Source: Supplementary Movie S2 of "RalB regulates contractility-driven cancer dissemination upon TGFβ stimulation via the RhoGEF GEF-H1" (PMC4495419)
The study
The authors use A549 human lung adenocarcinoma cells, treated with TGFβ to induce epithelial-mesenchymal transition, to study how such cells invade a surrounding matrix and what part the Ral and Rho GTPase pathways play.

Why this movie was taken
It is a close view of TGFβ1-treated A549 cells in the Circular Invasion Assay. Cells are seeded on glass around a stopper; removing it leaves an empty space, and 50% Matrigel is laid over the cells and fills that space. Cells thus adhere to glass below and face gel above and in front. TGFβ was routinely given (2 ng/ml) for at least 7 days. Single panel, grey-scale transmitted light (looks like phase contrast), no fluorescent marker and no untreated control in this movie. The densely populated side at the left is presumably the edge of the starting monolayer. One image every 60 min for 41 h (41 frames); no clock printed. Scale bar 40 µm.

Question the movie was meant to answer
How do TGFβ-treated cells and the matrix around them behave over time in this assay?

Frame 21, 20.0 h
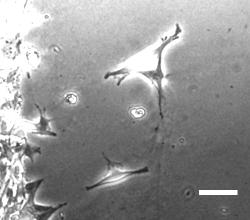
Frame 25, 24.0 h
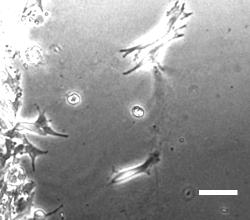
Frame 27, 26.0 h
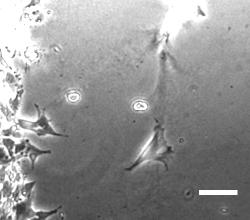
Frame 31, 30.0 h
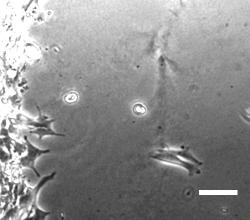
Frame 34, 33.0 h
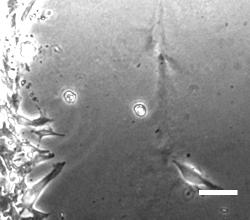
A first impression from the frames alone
Two round cells appear to become one round body containing internal structure. Seen: an elongated refractile cell becomes two separate round bodies at about 1 h. They stay side by side until about 18 h, look heart-shaped at 19-20 h, and from about 24 h form a single, more nearly circular outline with dark internal detail, larger than either original body. The notes treat it as a pair or strain marker and do not follow this change. Established: in other work, matrix-detached epithelial cells can enter one another (entosis), a Rho/ROCK-dependent and usually cadherin-dependent process. Inference: candidates are cell-in-cell invasion, late failure of an incomplete division giving one binucleate cell, compaction, or simply rotation so that one body lies above the other. Entosis would link directly to the Rho pathway under study, but rotation is the simplest alternative and traction in the nearby gel could cause it.

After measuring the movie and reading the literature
Two round cells draw into one outline
In one case, two small round cells that had touched for about 20 hours came to share a single rounded outline, most simply because the pair pressed together and tumbled; whether one cell entered or fused with the other could not be tested.

What cannot be tested comes first: this is one unlabelled pair in phase contrast at about 1 µm per pixel, so whether two cells, one cell inside another, or one fused cell lies in the final outline is not decidable.

The visible change is real. Two small round cells beside the migrating cells' path keep separate dark centres until about 11 h, overlap within a shared rim at 12-18 h, look heart shaped at 19-20 h, and mostly show one outline from 23 h. With one contour method the long axis is 15.6-15.8 px at 7-11 h and never exceeds 13.6 px in the 18 frames from 23 h on. The pair also turns in the plane before the notch closes. At 0 h the object is already lobed, so the division suggested by the first reader is not shown.

One part fails. The final body is not shown to be larger than either cell. My first figures used two edge definitions; with one definition the late width is 8.9 px against 8.8 px for a single body, and with the other the single bodies measure larger than the late outline. I therefore withdraw size as an argument against rotation and for constant volume.

The best reading remains a pair that presses together and tumbles (about 55%). The shared rim forms while the cells lie side by side, the early length is not regained, and two lobes or elongation return briefly at 25-28 h. Rotation alone stays live (about 23%). Entosis (about 12%) has no steady inner circle or vacuole in its favour, features reported in published entosis, and a nearby single round cell shows similar dark crescents. E-cadherin is nearly lost in these cells, but entosis without it is reported in an abstract I did not open.

Movie S3, on collagen, gives limited support: 4 of 4 measured groups, selected from 10 because they rounded, became rounder without losing area; two elongated or spread again and one may have lost its partner, leaving one clean case, untreated. At least three others stayed apart or separated. No rate and no TGFβ effect can be claimed.

None of the source figures I viewed, nor the passages found, mentions the pair. The nearest paper opened describes tension-dependent doublet contact and compaction in other cells. What remains new is a single example with an untested cause. Interest is low.

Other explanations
Rotation or tilt alone, one body above the other: about 23%. For: axis turns, the two bodies differ in focus in f15-f18, the outline alternates between compact and long in f24-f30, late first-minimum diameter 8.9 px equals one body at 8.8 px. Against: 0 of 18 late frames regain the early long axis, and the shared rim appears while both bodies are still side by side (f16-f21). My earlier size argument against it is withdrawn.
Entosis or other cell-in-cell event: about 12%. For: rounded unspread cells, ROCK-active setting, dark internal crescents. Against: no steady inner circle or vacuole, two lobes again at f26, E-cadherin nearly lost after TGFβ (Figure S1B); a nearby single round cell shows similar crescents. None of these excludes it.
Fusion, or a late failed division giving one binucleate cell: about 6%. For: lobed object at f1 could be sisters. Against: two lobes at f26. Nuclei cannot be seen.
Loss or death of one partner: about 4%. For: late first-minimum diameter equals one body. Against: gradual merging of rims, no fragment seen leaving.
Splice or drift artefact: not supported; the neighbouring debris dot stays in place.

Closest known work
Nearest: PMC10403547 (passages opened): doublet contact and aggregate compaction depend on actomyosin tension. Same: cells enlarge a shared contact. Differs: mostly fish keratinocytes and zebrafish cells, short contact or multicellular aggregates, not an A549 pair in Matrigel.
PMC3722483 (passages opened): review of cadherins expanding cell contacts; a mechanism untested here.
PMC5624876 (passages opened): entosis in A431 and MCF7, hourly time-lapse in MCF7; rounded inner cell in a vacuole, shrinkage, inner cell exit in 4 of 13. Same sampling; no vacuole or steady inner cell seen here.
PMC5505699 (passages opened): entosis after matrix loss or mitosis, needing RhoA/ROCK.
PMC4648412 (passages opened): alpha-catenin or epithelial cadherin loss impairs cell-in-cell formation; keyword search found no A549.
PMC10787830 (abstract only): entosis without E-cadherin need, so the cadherin switch does not exclude it.
Left as new: only one unlabelled example in this cell line and gel.

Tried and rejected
Size comparison of early bodies and late outline: failed its own control; the a check numbers 8.8 and 12.7 px must not be compared. Constant-volume arithmetic (11.1 px expected) is withdrawn with it. Single left round cell as size control: 11.3-15.3 px by one edge, 6.7-12.1 px by the other, too unstable to use. Threshold segmentation broke on dark centres. Dark-ring contour drifted off the object. Two-disc fit did not recover the obvious early doublets. Areas and volumes from contours not used: fringes change with focus. Claim that rounding in S3 needs no TGFβ narrowed: one clean untreated case (L193); both TGFβ cases are confounded.

